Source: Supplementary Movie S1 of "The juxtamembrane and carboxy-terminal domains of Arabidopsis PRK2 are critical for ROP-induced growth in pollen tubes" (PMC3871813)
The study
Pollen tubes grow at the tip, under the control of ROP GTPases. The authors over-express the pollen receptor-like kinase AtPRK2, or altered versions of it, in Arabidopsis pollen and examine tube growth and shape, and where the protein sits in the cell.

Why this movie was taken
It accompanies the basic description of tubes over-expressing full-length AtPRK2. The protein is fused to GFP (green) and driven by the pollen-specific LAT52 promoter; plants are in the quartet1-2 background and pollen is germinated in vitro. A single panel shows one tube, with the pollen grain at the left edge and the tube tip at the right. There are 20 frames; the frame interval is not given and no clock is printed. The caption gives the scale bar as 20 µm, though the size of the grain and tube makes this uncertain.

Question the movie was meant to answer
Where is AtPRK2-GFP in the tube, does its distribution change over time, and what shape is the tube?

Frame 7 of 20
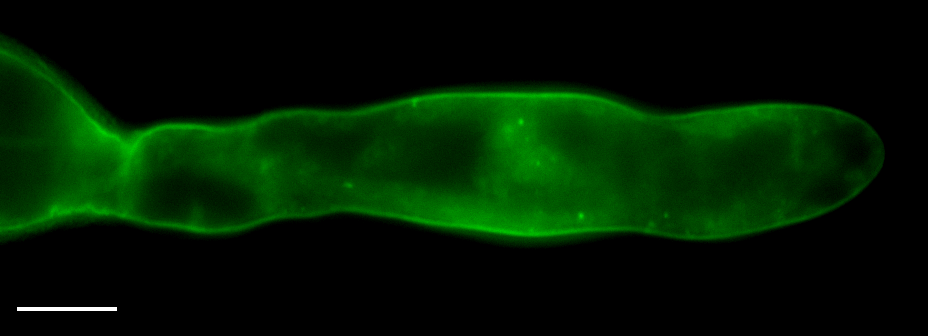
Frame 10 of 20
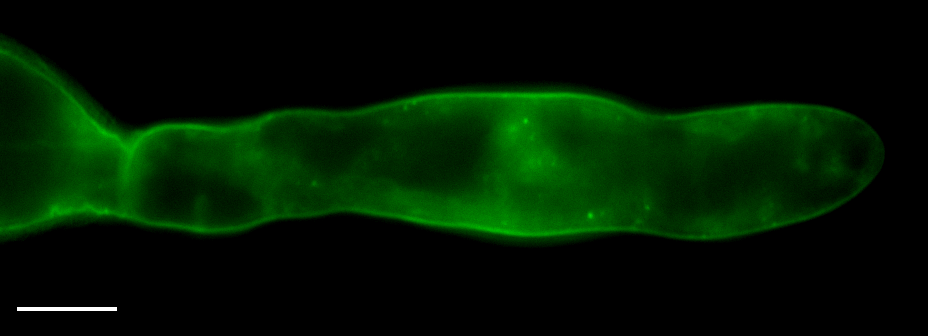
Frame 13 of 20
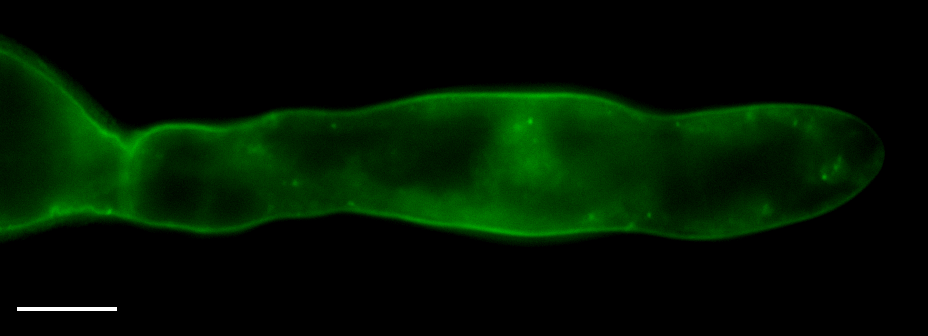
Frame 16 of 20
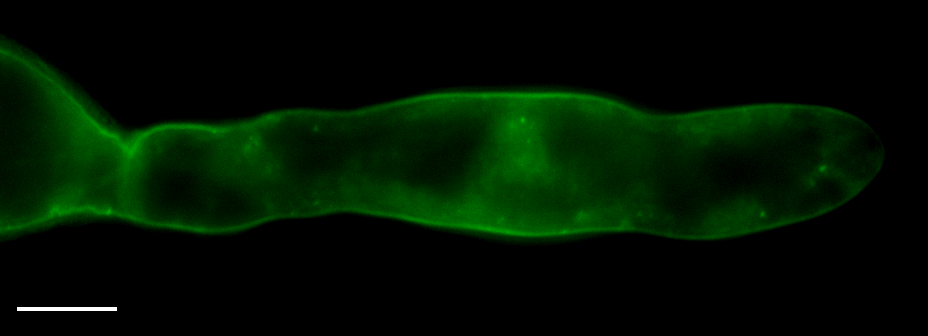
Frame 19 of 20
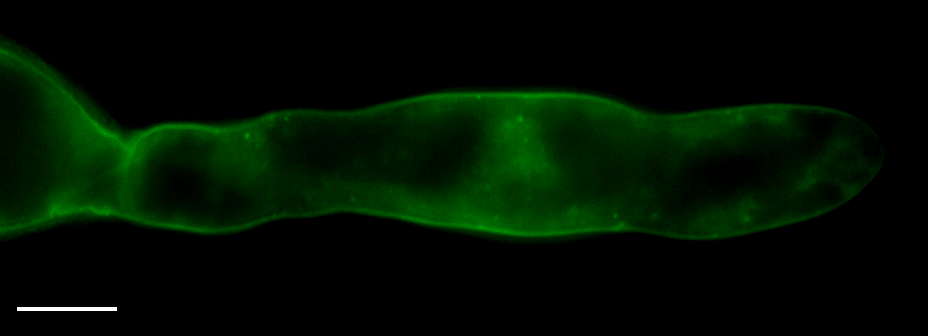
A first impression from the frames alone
Separate compartments reverse together from tipward to grainward just after frame 13. Seen: the bright central punctum creeps tipward to about frame 13, then moves grainward in every step to about frame 17. The small flank punctum is also moving tipward up to frame 13 and turns grainward at frame 14; the larger flank punctum, nearly stalled at 12-13, goes grainward over the same interval. The wall outline does not shift with them. Earlier notes described the shared drift but not the common moment of reversal in bodies at different depths and flanks. Inference: one cell-wide cause, such as vacuole volume redistribution, a pressure change, or a switch in actin-driven bulk flow, is simpler than independent motor reversals. It coincides roughly with retreat of puncta behind the apex and faster apical fading, so the whole cytoplasm may be withdrawing from the tip.

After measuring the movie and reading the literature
Some contents of a pollen tube turn together
In one bulged pollen tube, three tracked spots turn from tipward to grainward at the same moment (frames 13-14), but only 5 of 13 regions measured across the tube turn then, which is not more than chance would give, so a whole-cell withdrawal is not shown.

The tube is not filled evenly with cytoplasm. Large dark spaces, most simply vacuoles, are separated by a bright bridge across the widest bulge and a smaller one behind the apex, with thin lanes along the walls. The puncta ride in these parts.

The first reader's observation holds for 3 of 3 named bodies. The central punctum advances from frame 3 to 13 and then goes back. The larger flank punctum peaks at frame 13 and moves about 13 px grainward by frame 17. The small flank punctum also turns after frame 13, though its tipward leg lasts only two steps and follows a long grainward run. The grain and wall are still to 0.26 px or better, and a known shift was recovered accurately.

Their wider claim fails on the count. Of 13 interior regions, 5 turn after frame 13 and 8 do not. Other breakpoints have 0 to 2 turns, but independent streams shifted at random reach 5 at some breakpoint in 12.5% of trials. The strand at x~300 and the lower cortex keep going grainward, the lower bridge turned about three frames earlier, and upper cytoplasm near the tip goes on tipward to frame 18. A grainward surge does appear across 50 blocks (p about 0.007), but it is 0.054 after detrending and not significant without the central bridge. Withdrawal from the tip is also weak: the subapical region dimmed mostly before the turn, and apical cytoplasm held its signal relative to the wall.

What remains is suggestive. The bridge behind the apex turns at the same step as the central bridge, and their velocities match best at zero offset, raw and detrended. With 19 steps the strongest possible support per pair is about 0.05, and six pairs were tried.

I favour ordinary two-way streaming with some local coupling (about 50%), with coincidence close behind (35%). The driving force was not observed: there is no actin, tonoplast or nuclear marker, no clock, and one optical plane. Published work makes the behaviour unsurprising. In Arabidopsis pollen tubes the vegetative nucleus goes forward and backward with the surrounding vesicle stream (PMC11211427). Whether this bridge holds the nucleus is unknown.

The source paper uses the movie for tube shape and captions it as motile vesicles; all six main figures and Fig. S3 show no flow. The only other movie is a Z-stack, so this is one event in one tube. Timed Z-stacks with tonoplast and actin markers in several tubes would decide.

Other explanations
1. Coincidence among streams that reverse often (about 35%). For: p = 0.125 for 5 of 13; the named bodies also turn at other times (central f3, large flank f7, small flank f11) and were picked for agreement. Against: the bridge-tip match also holds after detrending.
2. One cell-wide cause, such as pressure or vacuole volume, withdrawing the cytoplasm (about 10%). For: a grainward surge of all 50 blocks at f13-17 (p 0.007 to 0.013); interior signal centroid 505.5 (f13) to 500.8 (f17); x 680-790 falls from 13.3% to 9.3% of interior signal. Against: 8 of 13 regions do not turn; the surge is p = 0.054 detrended, 0.09 without the bridge (0.37 detrended), 0.75 at x<460; the x 680-790 loss falls mostly in f8-13, before the turn, and the most apical interior does not end lower relative to the wall (1.29 at f13, 1.13 at f17, 1.34 at f20).
3. A vegetative nucleus or male germ unit in the bridge moving back and forth and dragging its surroundings. No nuclear marker, so untested (less than 5% as sole cause).
4. Stage drift, focus or bleaching (less than 3%). Drift excluded; wall sharpness and grain decay show no step at f13. Bleaching does explain the general dimming.

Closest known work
Nearest: PMC11211427 (opened by passages). In Arabidopsis pollen tubes the vegetative nucleus moves forward, backward or pauses, and its direction and velocity correlate closely with the surrounding vesicle streaming. Same: a central body and its surroundings reverse together. Differs: nuclear marker, growing tubes, no AtPRK2 over-expression. Left as new: only a possible match in timing between a bulge bridge and a bridge behind the apex, in one tube, not above chance by count.
PMC7921805 (opened by passages): sperm cells make forward and backward runs; different cargo, kinesin model.
PMC10346980 (opened by passages): actomyosin-dependent lipid droplet transport; no synchronous reversal in the passages read.
PMC4591342 (search result only): velocimetry of myosin-driven streaming in Nicotiana benthamiana.

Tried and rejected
Automatic linking of puncta was dominated by wall texture. Seeded tracks jump when a punctum fades (small flank before f7 and after f16; wall spots), and those parts were not used. Some blocks meant as static wall picked up cytoplasm or slid along featureless wall, so the grain and registration are the static reference. The tip outline measurement failed, so nothing is said about tip growth. The whole-cell surge weakened on detrending and on dropping the bridge. The count of simultaneous turns was not significant; it used 13 of the moving regions in a check, with the middle of the bridge left out as part of the same body, and regions were chosen after seeing the movie. My earlier 65% for coupling was lowered to 50% because of it.

